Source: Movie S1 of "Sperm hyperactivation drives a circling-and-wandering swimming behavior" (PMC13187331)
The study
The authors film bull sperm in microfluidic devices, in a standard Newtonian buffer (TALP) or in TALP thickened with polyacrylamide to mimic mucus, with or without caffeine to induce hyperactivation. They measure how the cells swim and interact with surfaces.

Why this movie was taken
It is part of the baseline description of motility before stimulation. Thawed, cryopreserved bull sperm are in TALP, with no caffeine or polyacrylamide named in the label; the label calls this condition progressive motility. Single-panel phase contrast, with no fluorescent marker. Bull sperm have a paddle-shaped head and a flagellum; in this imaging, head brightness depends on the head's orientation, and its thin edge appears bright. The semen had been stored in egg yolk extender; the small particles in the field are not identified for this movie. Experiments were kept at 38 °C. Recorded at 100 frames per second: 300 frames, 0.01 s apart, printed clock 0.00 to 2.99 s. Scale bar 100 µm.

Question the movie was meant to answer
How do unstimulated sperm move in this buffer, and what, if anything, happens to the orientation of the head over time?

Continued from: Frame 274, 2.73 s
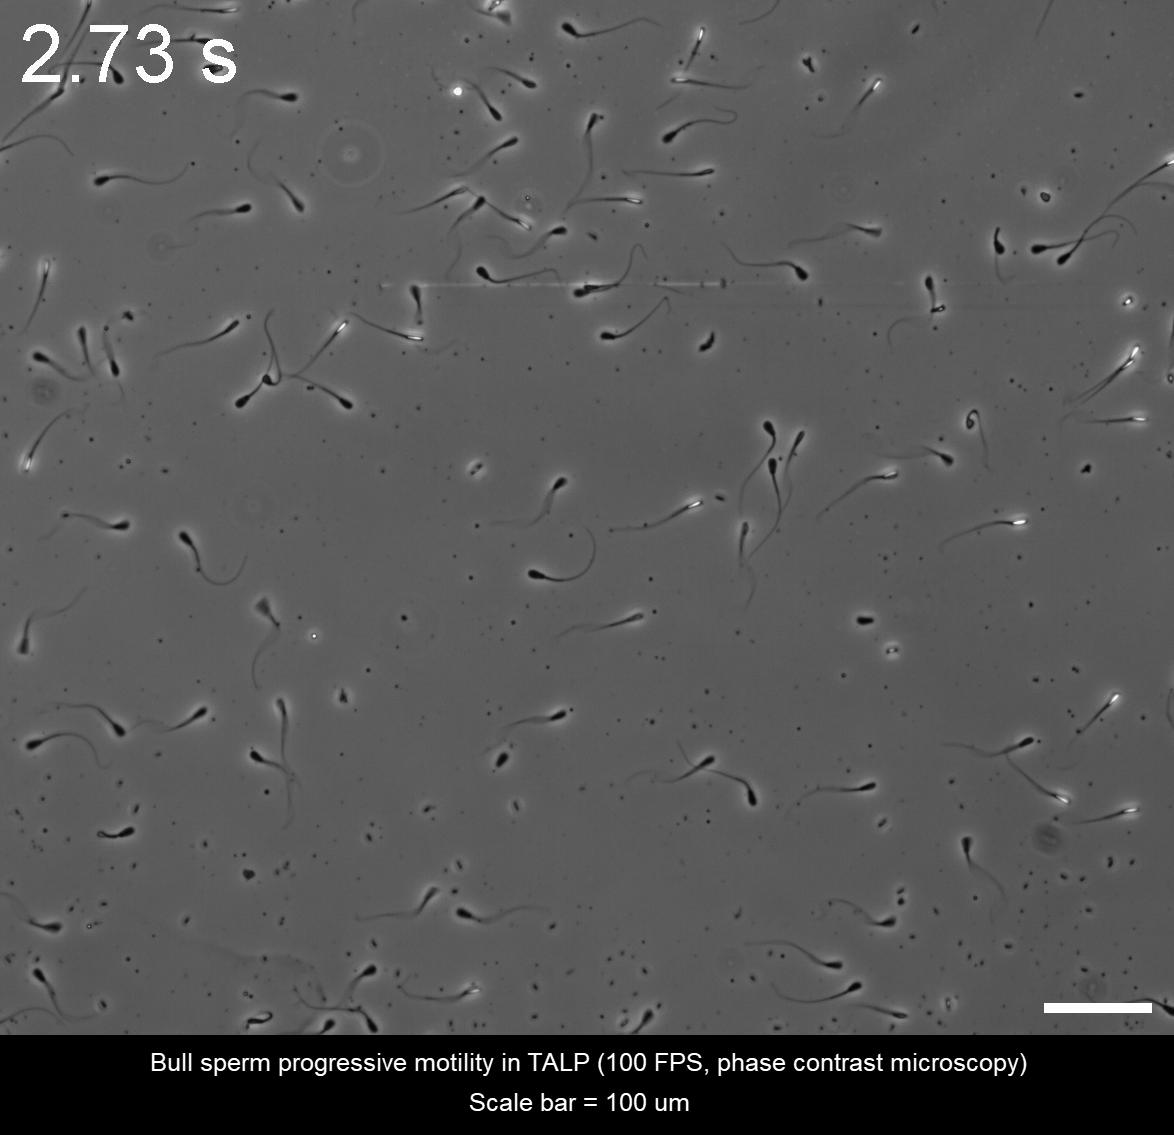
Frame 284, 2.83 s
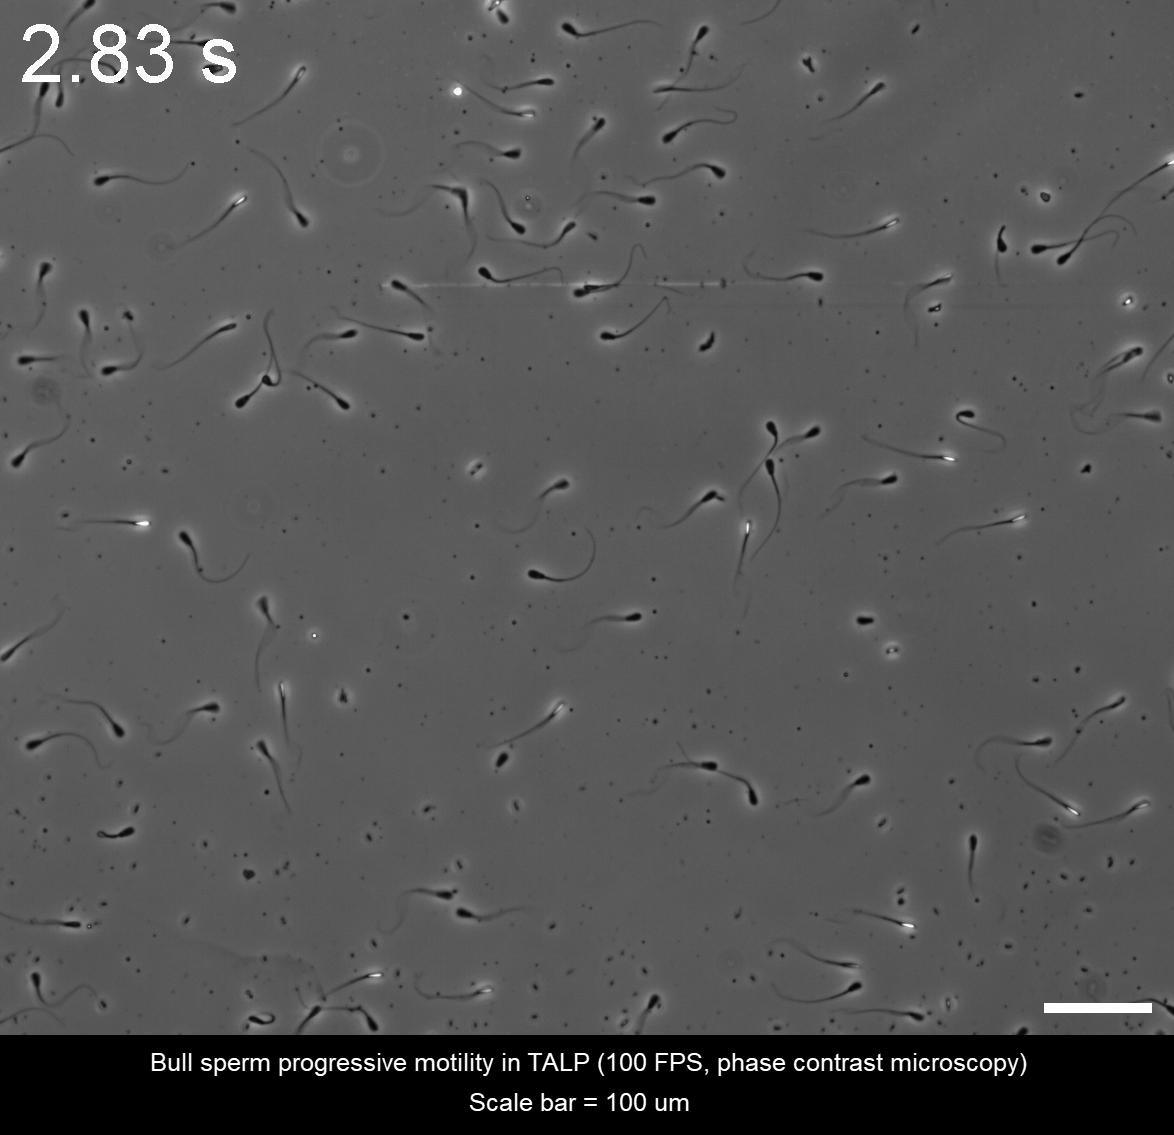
Nearly all free sperm keep reorienting with each beat, and some neighbours hold the same rhythm for several cycles. At lower right, two close cells show edge-on heads together at 2.73, 2.78 and 2.83 s and lie dark between, while a third above them matches at 2.73 and 2.78 s but is dark at 2.83 s. Flow could help hold the pair in step, but similar beat frequencies would look the same over three flashes. One of the pair hardly travels, while the other gains about 13 µm.

The cell just below the coiled-tail sperm looks dark in every sampled view from 2.73 to 2.81 s, then turns edge-on at 2.83 s, so a dark spell this short is not settling. The face-on swimmer at left is different: its dark spell has lasted since the start, apart from moments when other heads overlapped it.

The coiled-tail sperm turns over again, bright at 2.80-2.81 s and dark with its loop opened out at 2.83 s. That change in tail shape favours residual beating. Elsewhere, another swimmer at left gains about 18 µm (roughly 180 µm/s). The C-shaped cell stays inert, and rolling versus rocking remains open.

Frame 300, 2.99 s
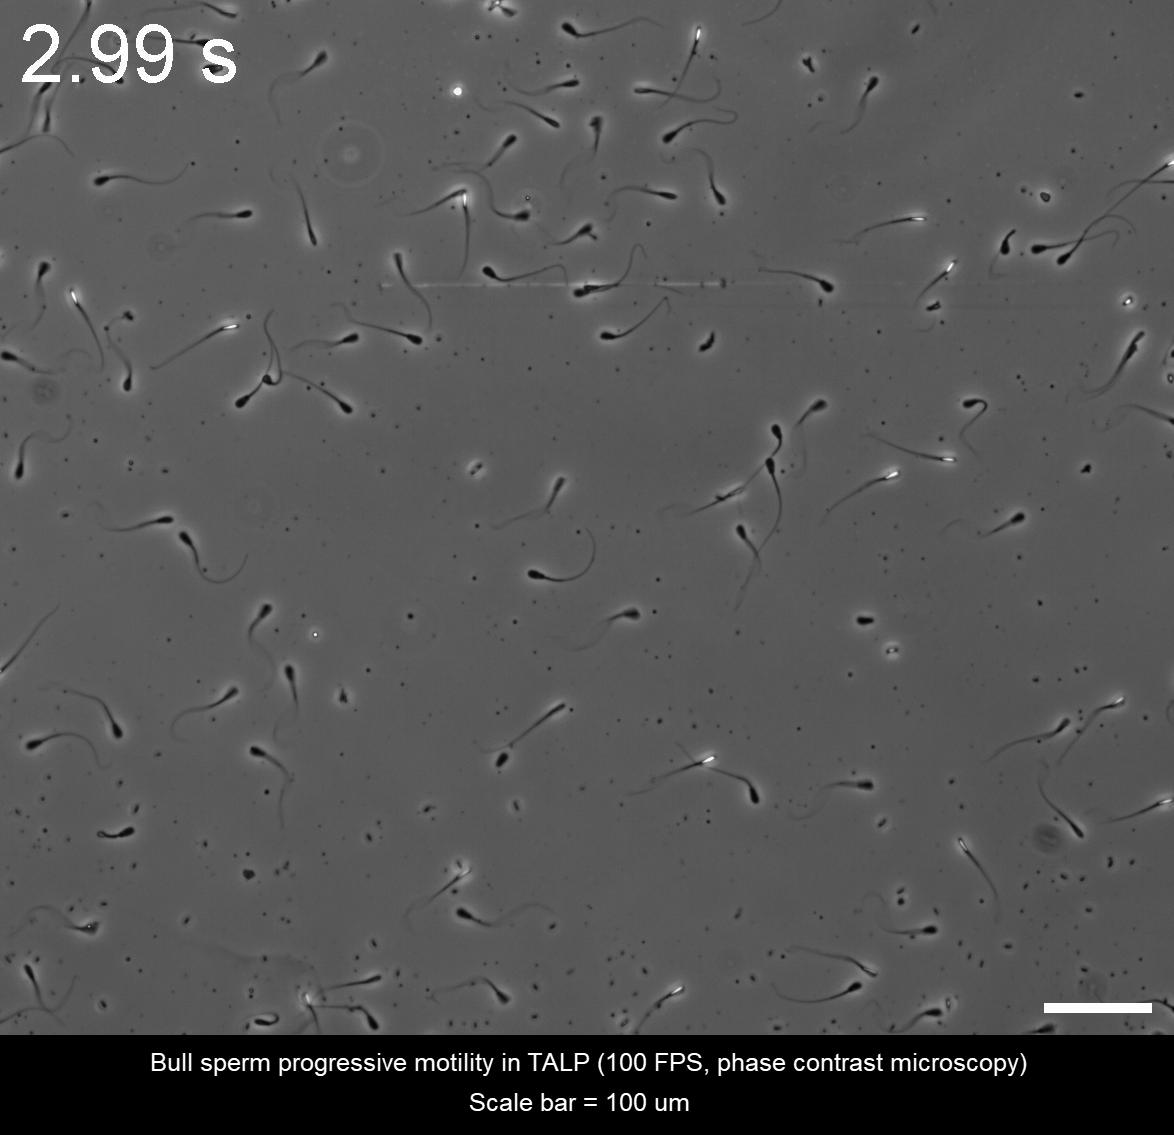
The free sperm end the movie as they began, nearly all reorienting with each beat and still travelling. Right of centre, one gains about 27 µm (roughly 170 µm/s) and shows its edge at 2.83, 2.88, 2.94 and 2.99 s, with a dark face between. Above the motionless crossed pair, another gains about 24 µm, edge-on at 2.86 s and narrow at 2.91 s. A nearby cell instead swings and flashes with almost no net travel, so head turning and useful thrust remain separable.

The coiled-tail sperm keeps changing its tail shape. Over the whole movie it has crept about 140 µm (roughly 45 µm/s) against the particle drift, so its damaged flagellum still beats. The C-shaped cell stays inert.

One swimmer did keep to a single face. At left it has advanced at roughly 120-130 µm/s for 3 s without a clear edge view, turning about 150° to its left. In other work, bull sperm that roll swim progressively and those that do not swim in circles (PMC8387022, PMC6023239), which makes rolling the likelier reading for the flashing majority. These views still cannot tell one face from the other, and the second study suggests that bull sperm may alternate the direction of their rolls, so rocking is not excluded.

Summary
Each motile sperm sends dynein-driven bending waves down its flagellum (mechanism known from other work), and in nearly all of them the wave both moves the cell and turns its flat head. From 0.00 to 0.12 s, heads change from broad and dark to narrow and bright and back as the tails beat. Progressive cells keep travelling throughout, mostly at about 105-150 µm/s; one covers about 53 µm between 0.38 and 0.76 s while showing its edge every 60-70 ms. Edge views usually recur every 40-70 ms and last 10-20 ms. In one cell followed from 2.21 to 2.36 s, a side-to-side swing takes about 100 ms and passes edge-on twice, so swing and roll angle probably share one source, a beat that leaves a single plane. Many other cells beat and flash but stay put while suspended particles drift past at 10-35 µm/s, so they are probably held at the surface. One free swimmer at left is the exception: from 0.09 to 2.99 s it beats and advances at about 120-130 µm/s with its broad face in view, along a steady left-hand arc. Cells without a visible beat, such as the C-shaped one, stay dark. At 2.99 s swimmers are still reorienting, with no loss of pace.

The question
The movie answers most of this. Unstimulated sperm mostly show low-amplitude bends and swim forward along straight or gently bending paths, although some beat without advancing. Their heads repeatedly change roll angle: edge-on and face-on views alternate within single swings at 0.79-0.84 and 2.65-2.73 s, and in advancing cells at 1.69-1.85 and 2.83-2.99 s. This goes on for 3 s in nearly every swimmer that could be followed. One swimmer keeps one face and turns about 150° on an arc of roughly 135 µm radius, although other heads overlap it at about 2.1-2.4 s. The authors read the flashes as rolling about the long axis, and rolling bull sperm in the same buffer swim progressively while non-rolling ones circle (PMC8387022). Rolling is therefore the likelier reading. The two faces look alike here, so these frames alone do not exclude rocking, and rotation direction cannot be read.

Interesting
The face-on swimmer (0.09-2.99 s) passes flashing neighbours in the same fluid, so its difference lies in the cell. Its beat may stay nearly planar and slightly asymmetric, so that without rolling the asymmetry is not averaged out and the path curves. I am confident of the missing flashes, less of the cause: some flashing cells also follow bent paths, and this is one cell. Measuring out-of-plane tail motion and path curvature in rolling and non-rolling cells would test it.

Edge views occur twice per head swing in the best-followed cell (2.21-2.36 s), but some other cells flash only about once per apparent swing. This could mean full rolls, or half rolls that alternate in direction, as holographic imaging shows in mouse and suggests for bull sperm (PMC6023239). Faster three-dimensional imaging, or an asymmetric mark on the head, would decide.

One coiled-tail sperm repeatedly turns over and creeps about 140 µm against the particle drift, starting before any swimmer reaches it. Its damaged flagellum therefore still beats, which I think is far likelier than passive pushing. Comparing such cells before and after ATP depletion would test this.

